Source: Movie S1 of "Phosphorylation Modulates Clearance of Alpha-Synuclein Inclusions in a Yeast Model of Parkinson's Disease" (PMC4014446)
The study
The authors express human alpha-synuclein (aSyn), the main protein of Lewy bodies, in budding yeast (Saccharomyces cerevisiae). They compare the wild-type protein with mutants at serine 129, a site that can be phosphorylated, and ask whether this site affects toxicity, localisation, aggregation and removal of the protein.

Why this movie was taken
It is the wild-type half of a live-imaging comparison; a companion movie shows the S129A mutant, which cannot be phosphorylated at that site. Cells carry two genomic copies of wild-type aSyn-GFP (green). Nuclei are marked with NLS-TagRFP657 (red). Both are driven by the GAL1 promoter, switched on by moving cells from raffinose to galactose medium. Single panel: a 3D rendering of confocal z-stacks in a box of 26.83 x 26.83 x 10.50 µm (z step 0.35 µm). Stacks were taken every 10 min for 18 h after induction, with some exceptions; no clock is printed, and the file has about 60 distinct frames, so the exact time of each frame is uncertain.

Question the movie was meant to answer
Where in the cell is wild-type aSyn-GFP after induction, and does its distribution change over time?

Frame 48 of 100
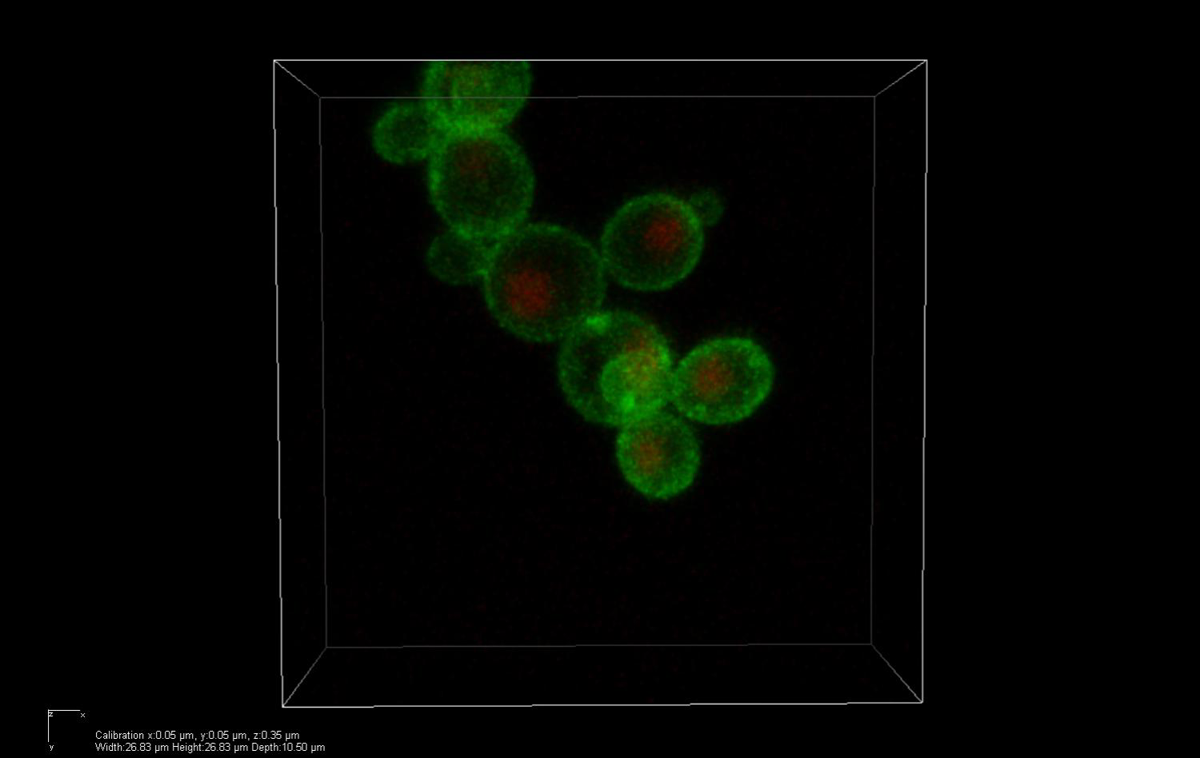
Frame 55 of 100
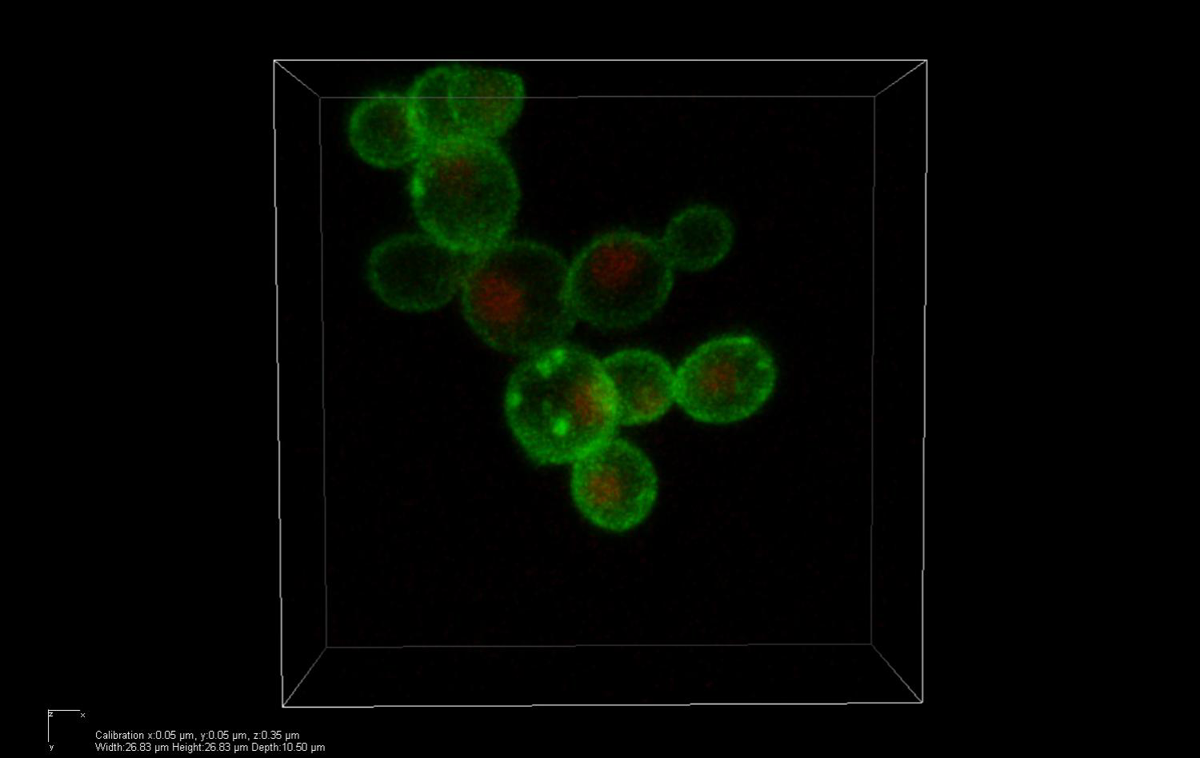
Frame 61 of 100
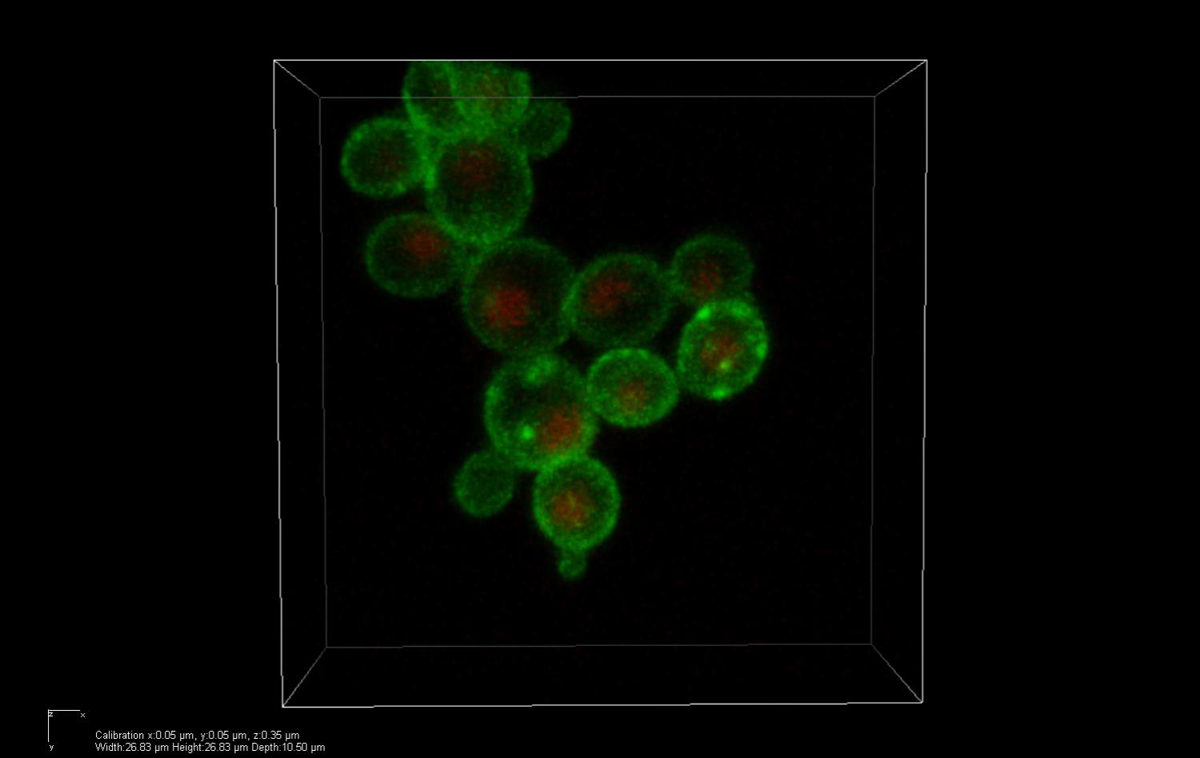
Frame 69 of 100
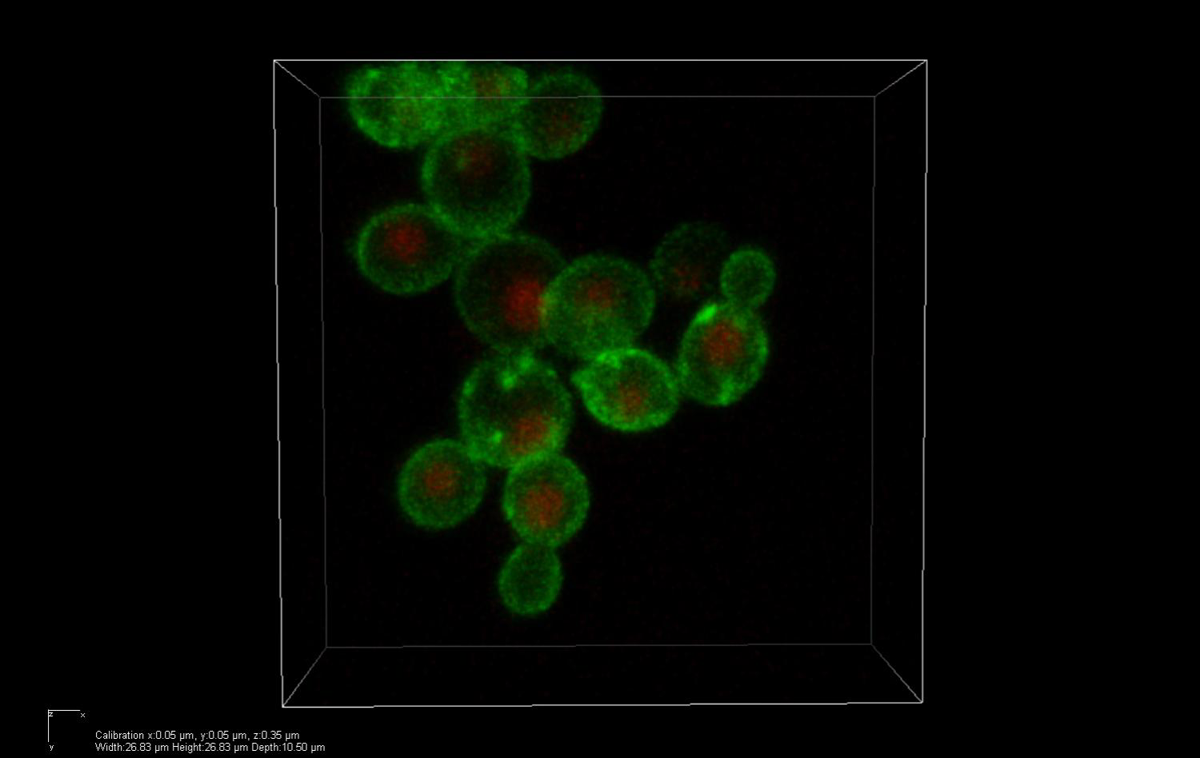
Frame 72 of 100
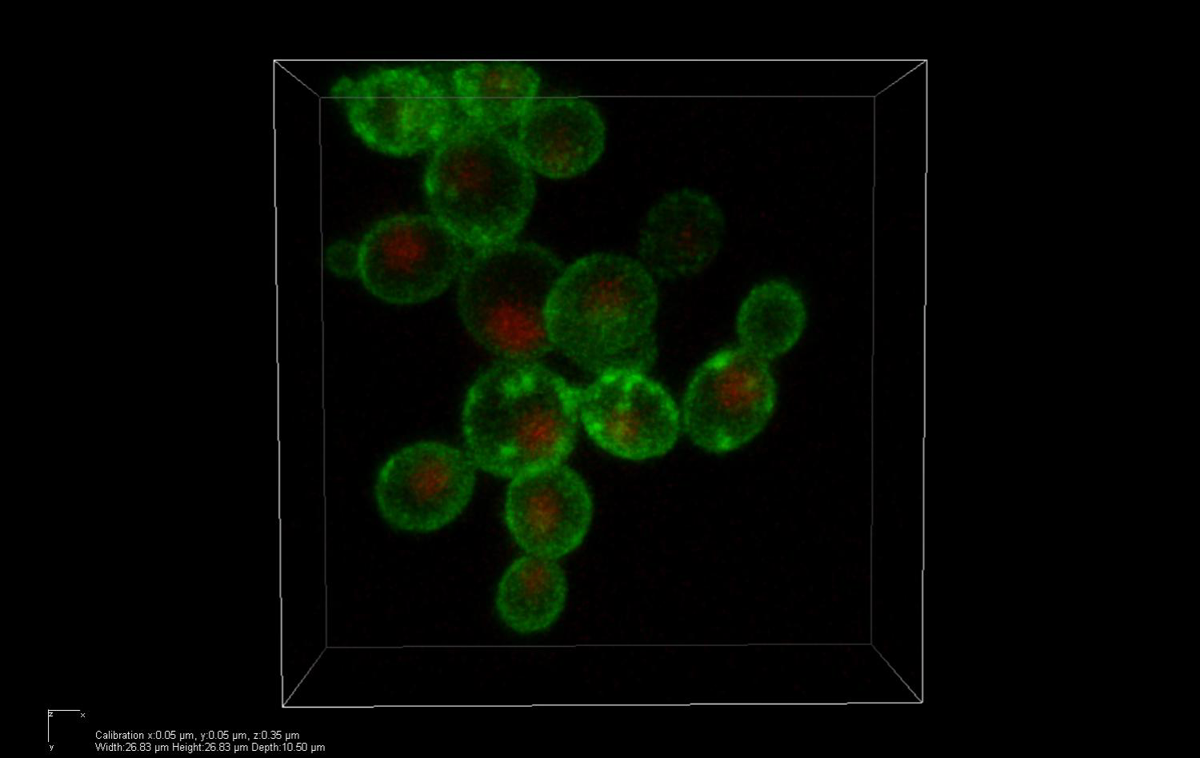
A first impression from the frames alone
The lowest-aSyn cells have the strongest nuclear marker, although GAL1 drives both. Seen: from about frame 42, and clearly in frames 48-55, 64-78 and 86-91, the weak mother has a thin, dim aSyn-GFP rim but the brightest NLS-TagRFP patch in the field. The bright mother and neighbour show the reverse. Known: both reporters depend on GAL1, so weak or late induction should lower both. Inference: her low aSyn is probably not simply poor galactose induction. Loss of one of the two integrated aSyn copies, aSyn-specific turnover, or a difference in translation could explain it. This changes the dose-threshold reading, because a cell with good GAL1 output can still have little aSyn and no foci. Bright GFP covering red in the rendering, and cell size or depth, are alternatives.

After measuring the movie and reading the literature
Nuclear marker does not track synuclein level
One large yeast cell makes little alpha-synuclein yet late in the movie has the brightest nuclear marker, but the pattern does not hold across eight measured cells, and the likely reason is that the marker gene is on a plasmid while the synuclein genes are in the chromosomes.

What could not be tested comes first: there are no raw stacks, plasmid counts or mRNA, so any cause is inferred.

The first reader saw that the cell with the least alpha-synuclein-GFP had the brightest nuclear marker and concluded that poor GAL1 induction could not be why her synuclein is low. For this one cell, late in the movie, the observation holds. The weak mother has the lowest mean rim of eight cells, though barely below her two presumed daughters, and second lowest total GFP. Her nucleus is the brightest tracked in 19 of 21 distinct frames from 66 to 98, but in 0 of 25 from 26 to 64, when the bright mother leads in 24.

The wider statement fails. Over frames 55-72 the two mothers have equal red; the bright mother merely looks yellow where green overlies her nucleus. The two daughters have dim rims and ordinary red, and the cell with least red has a middling rim. No correlation was detected across eight cells (-0.02 to -0.24, p>0.5), but only a strong one would have been: power is 44% for a true r of 0.7. In several frames red total and rim were negatively related, in others not.

Part of the reader's reasoning survives. The weak mother's red exceeds the upper cell's from frame 5, although her rim GFP is then a fraction of it. So a single shared delay of GAL1 cannot account for every cell, although against the bright mother both her signals lag.

The simplest reason lies in Methods: the marker is carried on pESC-LEU, the synuclein genes are integrated at two chromosomal sites. EasyClone describes its pESC-derived vectors as 2-micron plasmids and measured 4-5 times greater single-cell spread than from integrated genes. Red need not follow GAL1 output. In the S129A movie, 1 of 5 cells, the brightest green, is almost without nuclear red while 2 dimmer ones have clear red.

This does not explain why her synuclein is low. Three of three presumed members of her lineage have dim rims and none of four in the bright lineage do, but relatives are not independent. Her rim climbs from 0.14 to 0.76 of the upper cell's, which argues against a simple lost gene copy, and larger cells tend to have dimmer rims. Slow accumulation and dilution are plausible; loss of an insertion, turnover or Gal4 competition remain open at low probability.

Fig 7 shows stills of the experiment and Fig 3 broad GFP variation, but the opened figures and passages do not relate the two signals. Inclusion formation is already known to depend on concentration. The lesson is a caution: this plasmid-borne marker should not be used to judge GAL1 strength in single cells.

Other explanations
1. Green masking red in rendering: 5-10%. Against: BM had the field's top red at f42-47 with mean green 104-113 over her nucleus. Hue explains the reader's 'reverse'.
2. Depth: about 10% for WM; probable for BM's late fading. Depth alone cannot lower green and raise red.
3. Late or weak GAL1 induction alone: 10%. WM green is late; her red trails BM (about half at f12) but leads UC from f5, so one shared delay does not fit all three cells.
4. Loss of one aSyn insertion: 8%. For: lineage rims 49-56 v 90-105, ratio about 0.55. Against: WM ratio to others climbed three- to fivefold; UC (80) is intermediate; LB rises to 66-76 at f88-98, partly overlap.
5. aSyn-specific turnover or translation: 7%; consistent with early red without green, no test available.
6. Gal4 titration by a multicopy GAL1 plasmid: 10% as contributor. Predicts an inverse relation, not detected, but n=8 is underpowered.

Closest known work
Nearest: PMC4282123 EasyClone (opened, passages). Same: pESC-derived episomal plasmids including a pESC-LEU RFP, much more cell-to-cell spread than integrated genes. Differs: TEF1 promoter, flow cytometry, no aSyn. What is left as new: only that one aSyn-GFP movie shows the consequence; no new mechanism.
PMC7652418 SCAMPR (opened, passages): 2-micron GFP reporter used to measure single-cell copy heterogeneity; different plasmid and aim.
PMC6484782 (opened, passages): GAL1 aSyn-GFP inclusions are strictly concentration dependent; cell-to-cell variation noted. Explains low-aSyn cells lacking foci; does not compare plasmid red with GFP.
PMC4014446: source paper. Gal4 titration: only titles/abstracts of generic decoy papers seen, none opened.

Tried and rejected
Inverse correlation: not found per frame, on cell means, without UC (-0.18 and -0.43 with rim, -0.04 with GFP total), or after allowing for radius. Constant half dose: ratio not constant. Green masking: red stays high under green. Shared late start of both reporters: rejected as general, since WM red leads UC from f5. Per-frame red total v rim was often negative (-0.73 at f78, -0.60 at f48), mildly in favour of the reader, but near zero at f55, f61 and f88. Set aside: BM and UC after f77 (depth), BM and WM at f75-77 and WM at f91 (overlap or tracking). Daughters: LB to WM from elongation at f55 and red in LB at f56; RD to WM from WM's red dip at f32-36; both inferred.

